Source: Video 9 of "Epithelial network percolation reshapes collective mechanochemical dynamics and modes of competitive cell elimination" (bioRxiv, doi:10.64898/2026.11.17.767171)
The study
The authors mix control MDCK cells (briefly treated with DMSO and washed, called DWO) with DNA-damaged MDCK cells (briefly treated with mitomycin C and washed, called MWO) in one monolayer, and film how the two populations interact.

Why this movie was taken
It is a drug test on actin in the co-culture. DWO cells express Lifeact-mCherry, which labels F-actin (orange, yellow to white where brightest). MWO cells carry no actin label, so the dark areas between orange cells are occupied by MWO cells, not empty; their nuclei are blue. Nuclei in orange cells look purplish. The authors use the name EpiArms for elongated, F-actin-rich protrusions from DWO cells toward MWO cells. Latrunculin A (100 nM), which disrupts actin polymerization, is added at time 0. Single panel, live confocal fluorescence; the printed clock runs from -60 to 140 min over 51 frames, so about 4 min apart. Scale bar 20 µm.

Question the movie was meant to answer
How do the shape and protrusions of the labelled DWO cells compare before and after the drug is added, and if anything differs, when and where?

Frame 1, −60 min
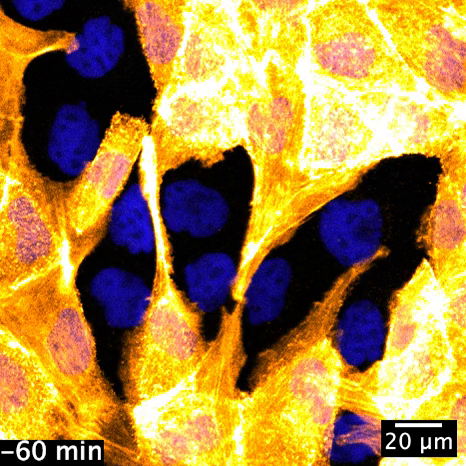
This is a mixed MDCK epithelium in which healthy DWO cells surround small groups of DNA-damaged MWO cells, and the experiment asks whether the DWO cells need continuous actin assembly to keep reaching into their damaged neighbours. Lifeact reports F-actin only in the DWO cells, so the MWO cells appear as unlabelled territories around their nuclei, and their own actin cannot be judged. In epithelia generally, branched actin pushes broad lamellipodia forward, while parallel bundles and actomyosin stiffen long extensions and pull along them. Latrunculin A binds actin monomers, so filaments that turn over should not be replenished.

An hour before the drug, the DWO cells already have well-developed EpiArms. One cell sends a narrow, intensely Lifeact-labelled arm between MWO nuclei, nearly spanning the damaged group. A broad-based arm, with F-actin bundles along its length, tapers between two MWO nuclei until its tip almost meets an extension from a DWO cell opposite. A third, less F-actin-rich arm ends in a small blunt tip beside an MWO nucleus. The smooth, concave flanks of the larger arms suggest tension, probably borne by those bundles. Elsewhere, DWO cells keep strong F-actin at their shared borders. One frame cannot show whether the arms are extending, holding or retracting; the predrug hour supplies that baseline.

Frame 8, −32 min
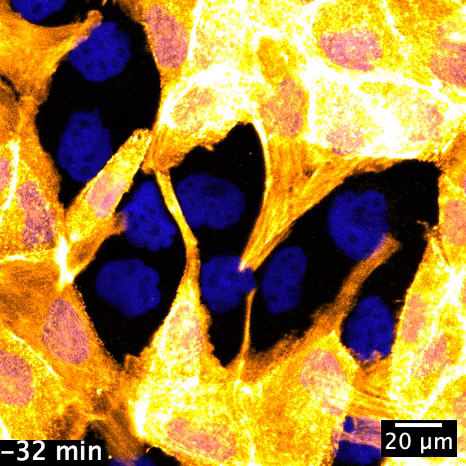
Before any drug, the DWO cells continually remodel their EpiArms, so the baseline is turnover rather than steady advance. The two facing arms touch tip to tip by about −56 min, slide side by side at −52 min and have parted by −48 min. The upper one then pulls back roughly 10 µm into a blunt, bundle-rich wedge, while its partner narrows from a broad-based triangle to a thin strand. Such thinning would fit loss of lamellar actin around a surviving bundle, perhaps with stretching.

The long arm between MWO nuclei still spans the group but becomes slimmer and dimmer in Lifeact, suggesting fewer filaments or less compaction along it. Elsewhere DWO cells gain ground: the arm at the upper MWO nucleus widens and lengthens, the third arm's tip broadens, and from about −40 min a small lobe reaches a neighbouring MWO nucleus, probably by local branched-actin assembly.

Thinning or retraction of one arm after the drug will therefore not be diagnostic; a loss of new protrusions across many cells would be.

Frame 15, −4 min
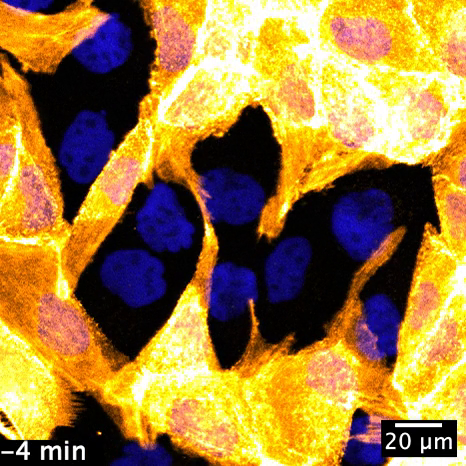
Just before the drug, the DWO cells still retract old EpiArms while building new ones, so protrusive capacity is intact. The upper bundled arm withdraws by roughly 15 µm, leaving a blunt, jagged tip clear of the MWO nucleus it had reached; contraction along its bundles after adhesion loss could explain this. Small holes open between the bundles at its base from about −28 to −20 min, so its actin sheet is already perforating. The facing strand shortens slightly, while its base spreads into a bundled fan.

Meanwhile, the DWO cell at the far end of the long arm pushes out a lobe that by −4 min lies along that arm and overlaps the edge of an MWO nucleus, so it may be using the arm as a track. Another DWO cell spreads a thin Lifeact-positive sheet across part of a lower MWO nucleus, presumably above or below it. The elongated DWO cell on the left loses its side lobe but joins the DWO cell above, separating two MWO groups.

Between −8 and −4 min the DWO cell at the lower left starts to round: its margin draws in along parallel retraction fibres and its Lifeact signal rises, as at mitotic entry.

Substantial retraction therefore occurs without latrunculin, but new protrusions accompany it.

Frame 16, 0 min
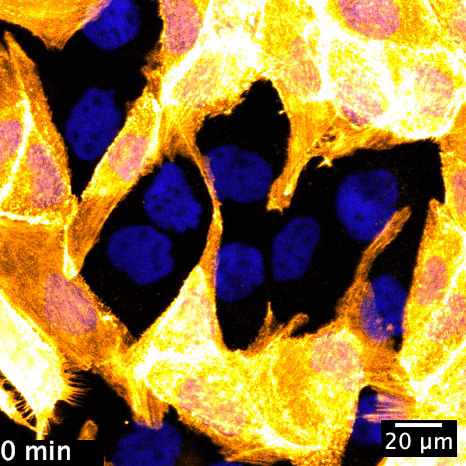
At the moment of drug addition, the DWO cells keep their main EpiArms but pull back at several thin margins. Relative to nearby MWO nuclei (the whole field shifted by about 10 µm, probably from handling), the thin strand shortens by several micrometres, leaving a very faint thread beyond its tip, perhaps a retraction fibre. The bundled arm shortens by only about 2 µm, but the already perforated lamella beside its base opens further and its edge recedes into a notch around a spiky, Lifeact-rich remnant, suggesting local loss or tearing of the thin actin sheet.

The lower-left DWO cell, already drawing in at −4 min, brightens sharply and retracts further, so its fibres lengthen. This resembles mitotic rounding, in which the contracting cortex pulls away while retraction fibres keep their tips anchored (PMC10165398); because it began before the drug, it is not a latrunculin effect. By contrast, the long arm still spans the damaged group, the third arm holds its length and the sheet still covers part of the lower MWO nucleus.

Latrunculin can act within minutes, but this early retraction could also reflect handling or the baseline turnover.

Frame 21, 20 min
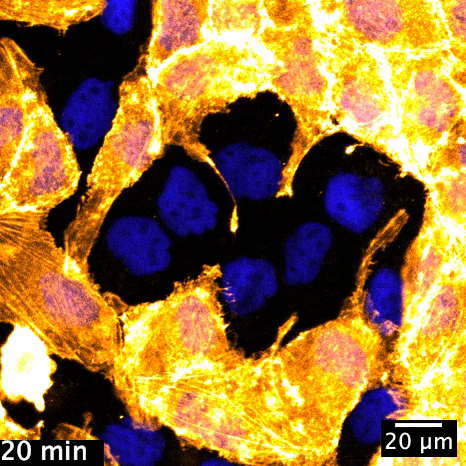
With latrunculin on board, the DWO cells lose thin, actin-dependent connections faster than they replace them. The long arm thins by 12 min and parts by 16 min, joining two MWO compartments. Its upper portion remains as a slender strand ending in a Lifeact-rich bulb, while the DWO cell below draws back to a ragged edge trailing short fibres. That separation fits residual actomyosin tension pulling on a weakened link, though whether the arm broke or two cells' tips detached is unclear.

Other DWO cells also withdraw: the perforated lamella opens into a smooth concave margin, leaving a rod-like Lifeact remnant at its edge, the bundled arm narrows, and the sheet over the lower MWO nucleus leaves only remnants. Gaps open between some DWO neighbours. The bright lower-left cell completes its rounding, but this began before the drug and looks mitotic. Lifeact becomes patchier, but bundles persist, including in the third arm, suggesting that stable filaments outlast rapidly turning-over actin.

Unlike the baseline, retraction is now widespread with no sustained new EpiArm, strengthening the case for a drug effect.

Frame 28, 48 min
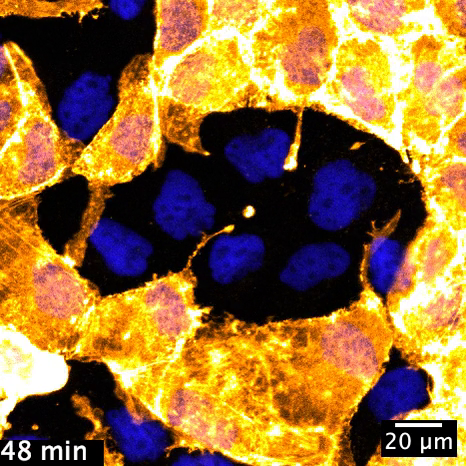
Under latrunculin, the DWO cells' remaining EpiArms fail mainly by thinning, fraying or breaking. By 24 min the long arm's upper strand has severed near its tip. Its Lifeact-rich bulb is stranded among the MWO cells and rounds up, while the stump recoils, as expected of a tensioned link with little actin left. The bundled arm wastes to a thin stalk with a bright knob, and the third arm frays and shortens.

One DWO cell is an exception: from about 28 to 40 min, its ragged margin extends alongside an MWO nucleus, then draws out into a beaded thread by 48 min as its body moves away. Limited residual assembly could contribute, but a tip still stuck to the MWO layer, being stretched, would explain the thinning better.

Stress fibres fade in the lower DWO cells, leaving mottled F-actin, so some stable bundles are now yielding too. Cell-border actin largely persists, and the margin facing the damaged group becomes smoother overall.

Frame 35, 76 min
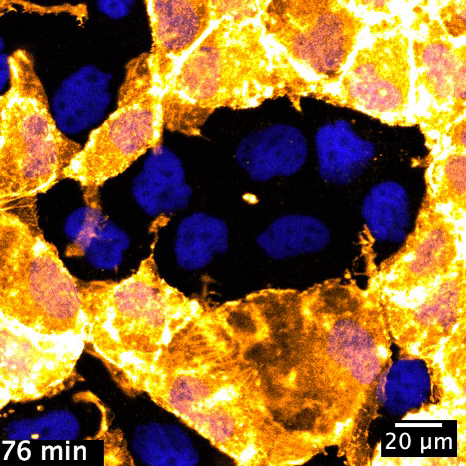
Under latrunculin, the DWO cells lose more of their remaining EpiArms, mainly by steady shortening rather than by sudden recoil. The bundled arm's stalk draws back from roughly 25 µm to a stub of a few micrometres. The third arm splits into fine branches, then collapses into a ragged brush, and the MWO nucleus beside it travels about 20 µm toward the upper MWO nuclei. The beaded thread is more durable: it broadens near its tip around 60 min, then shortens from about 26 to 18 µm but still ends in a knob between MWO nuclei, so its attachment probably holds.

Protrusion is not abolished. From about 52–56 min, a dim lobe spreads from the lower margin next to the thread-bearing cell, reaches roughly 15 µm by 68 min, then withers to frayed strands by 76 min, as if residual assembly can start an extension but not sustain it.

The elongated DWO bridge on the left detaches from the cell below, and an MWO nucleus now overlaps it. In the large lower DWO cell, Lifeact clears into dim patches beside bright aggregates, probably network collapse, though local thinning could contribute. Border actin persists elsewhere. The bright lower-left cell respreads and its nucleus reappears, as at mitotic exit.

The lower DWO margin also bulges forward by about 10 µm as nearby MWO nuclei shift the same way, suggesting tissue rearrangement.

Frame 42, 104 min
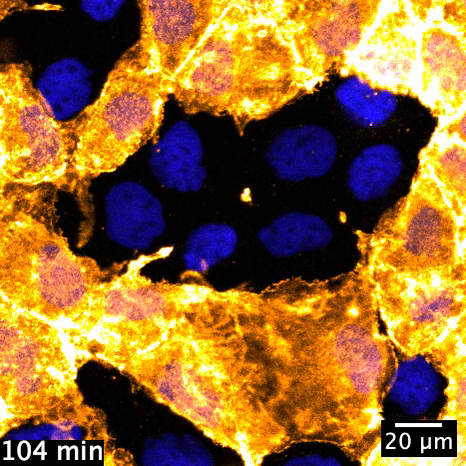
With assembly still impaired, the DWO cells lose another arm by severing, and the damaged territory becomes less divided. The third arm's brush thins to one branch by 84 min, swells into a knob on a thin stalk by 88 min, and loses its F-actin-rich link between about 92 and 96 min. Its tip remains as a compact Lifeact-rich remnant among the MWO cells while the stump stays as a spiky point, much as the long arm failed. A very faint thread still lies between them at 96 min, so a membrane tether may outlast the actin.

The left DWO bridge narrows to a dim strand as the MWO nucleus it overlapped shifts clear by roughly 15 µm. The surviving beaded thread, beside the lower MWO nucleus, stays near 20 µm but pivots, thickens and brightens: F-actin can still be retained or compacted, perhaps bundled by myosin, without clear extension. The frayed strands of the earlier lobe vanish, and only a small lobe appears nearby from about 100 min.

The upper DWO margin loses its dim left lamella but bulges broadly forward farther right, while an MWO nucleus moves against that border. Such collective shape change probably reflects persisting junctional tension and tissue flow, rather than EpiArm recovery.

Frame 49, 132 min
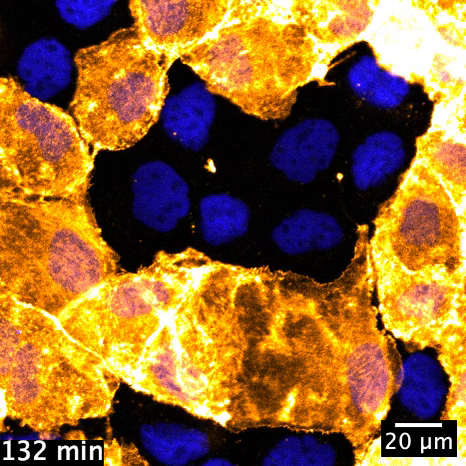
Late in latrunculin treatment, the DWO cells lose their last prominent arm inside the central damaged group, whose lower border becomes largely a smooth arc. The former beaded thread, beside the lower MWO nucleus, thins to a tapered tip by 116 min, is a short spur by 124 min and has merged into a low lobe by 132 min. Only two tiny Lifeact-positive dots stay near its former tip, so most of its actin core was withdrawn, probably after its attachment gave way. The dim left strand draws against the DWO cells beside it, closing the intervening gap by 124 min. The left MWO nuclei also move farther into their territory.

From about 124 min, the third arm's stump stands out as a horn along the neighbouring DWO cell, roughly 20 µm long by 132 min, as the lower margin beside it draws in and a gap opens along that border. It is therefore a remnant, probably held by a stretched junctional attachment, rather than a new arm; a faint thread still runs from it toward the severed tip.

At the upper right, fine fibres span newly exposed MWO territory as DWO cells separate, and one of them becomes intensely Lifeact-rich with its nucleus masked, as when a cell rounds. Lifeact clears further in the large lower cell, yet many borders stay F-actin-rich, and severed remnants persist.

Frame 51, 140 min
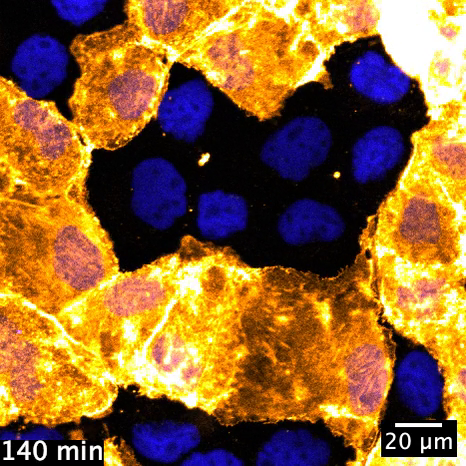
Two hours and more into latrunculin, the DWO cells remodel and reseal their own borders but rebuild no EpiArms. The horn left from the third arm's stump folds against its DWO neighbour by 140 min, reducing the gap between them to small holes, as a stretched junctional attachment would. The row of gaps between two left DWO cells also closes. The fibres at the upper right shrink to a short fragment by 136 min, leaving a cleaner margin beside a DWO cell that stays intensely Lifeact-rich, as if rounded. The upper bulge narrows to a short wedge, and a low lobe on the lower margin advances only a few micrometres.

F-actin is still dynamic: the star-like focus in a lower DWO cell gives way to a linear band, and the large cell's coarse web becomes short streaks, though focus may contribute. Partial inhibition with continuing myosin contraction could explain this.

Overall, before latrunculin, arm loss was offset by new protrusions; from about 12–16 min afterward, arms thinned, severed or retracted without lasting replacement. There is no vehicle control, but in a companion co-culture given a MEK inhibitor, long DWO arms outlast drug addition by more than an hour, so adding a drug does not by itself remove them.

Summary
DWO cells penetrate damaged MWO groups with F-actin-rich EpiArms, whose persistence probably depends on actin assembly, adhesion and tension. From −60 to −4 min, these arms turned over: facing tips met and parted, one bundled arm withdrew about 15 µm, and the long arm thinned, while other DWO cells spread lobes and sheets. At 0 min thin margins drew back. The long arm parted by 16 min and its upper strand severed by 24 min, leaving a rounded remnant. Stress fibres then faded into patches. By 76 min the upper bundled arm was a stub, and a new lobe of roughly 15 µm had formed and withered. The third arm lost its actin-rich link at 92–96 min. A beaded thread drawn out by 48 min lasted longest and was gone by 132 min. DWO margins still bulged, and some borders separated and resealed, so contraction and residual actin dynamics probably continued. One lower-left DWO cell rounded and respread, but it began before the drug and looks mitotic. By 140 min the MWO cells occupied one largely undivided central territory.

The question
Before latrunculin, DWO cells were elongated, with long tapering arms between MWO nuclei; arms were lost and gained (−60 and −4 min frames). Afterward, arms thinned, frayed, severed or retracted without lasting replacement. The change was widespread from about 12–20 min, advanced at 48 min and nearly complete by 132–140 min. It was greatest along DWO margins facing the central MWO group: the largest MWO territory filled about 65% of its convex outline before the drug and about 85% from 48 to 92 min, then 78% at 140 min as DWO margins bulged in. Lifeact became patchier inside cells, while many borders stayed F-actin-rich. The movie answers the before-and-after comparison clearly. It only partly establishes cause: retraction began before treatment, the field shifted at addition, and there is no vehicle control. In the companion MEK-inhibitor movie (Video 10), long DWO arms outlast drug addition by more than an hour, which argues against drug addition alone. In untreated co-culture (Video 8), arms also disappear over hours, so the latest losses here are weaker evidence than the early ones.

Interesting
1. Severed arm tips persist as compact Lifeact-rich remnants among MWO cells, one from 24 to 140 min. They may be sealed cell fragments containing stable actin, or engulfed material; a faint thread between the second remnant and its stump suggests that a membrane tether can outlast the actin. Persistence is clear; location and contents are unknown. DWO and MWO membrane labels, z-stacks and FRAP would distinguish these.

2. Arms may physically partition damaged cells. Seven MWO nuclei lie in three nearly separate compartments at −60 min, and seven share one territory at 140 min; the nucleus beside the third arm travelled about 20 µm while that arm collapsed. The merging is clear, but a mechanical role is moderately likely at best, because the drug may also affect MWO cells. Laser-cutting single arms without drug, with MWO membranes labelled, would test it.

3. F-actin pools differ in apparent sensitivity: arms and stress fibres fail while many border bands persist. Border filaments may turn over more slowly or be better protected. I am fairly confident of the difference, less of its cause, since focus and thickness vary. Predrug FRAP, dose series and z-stacks would test it.

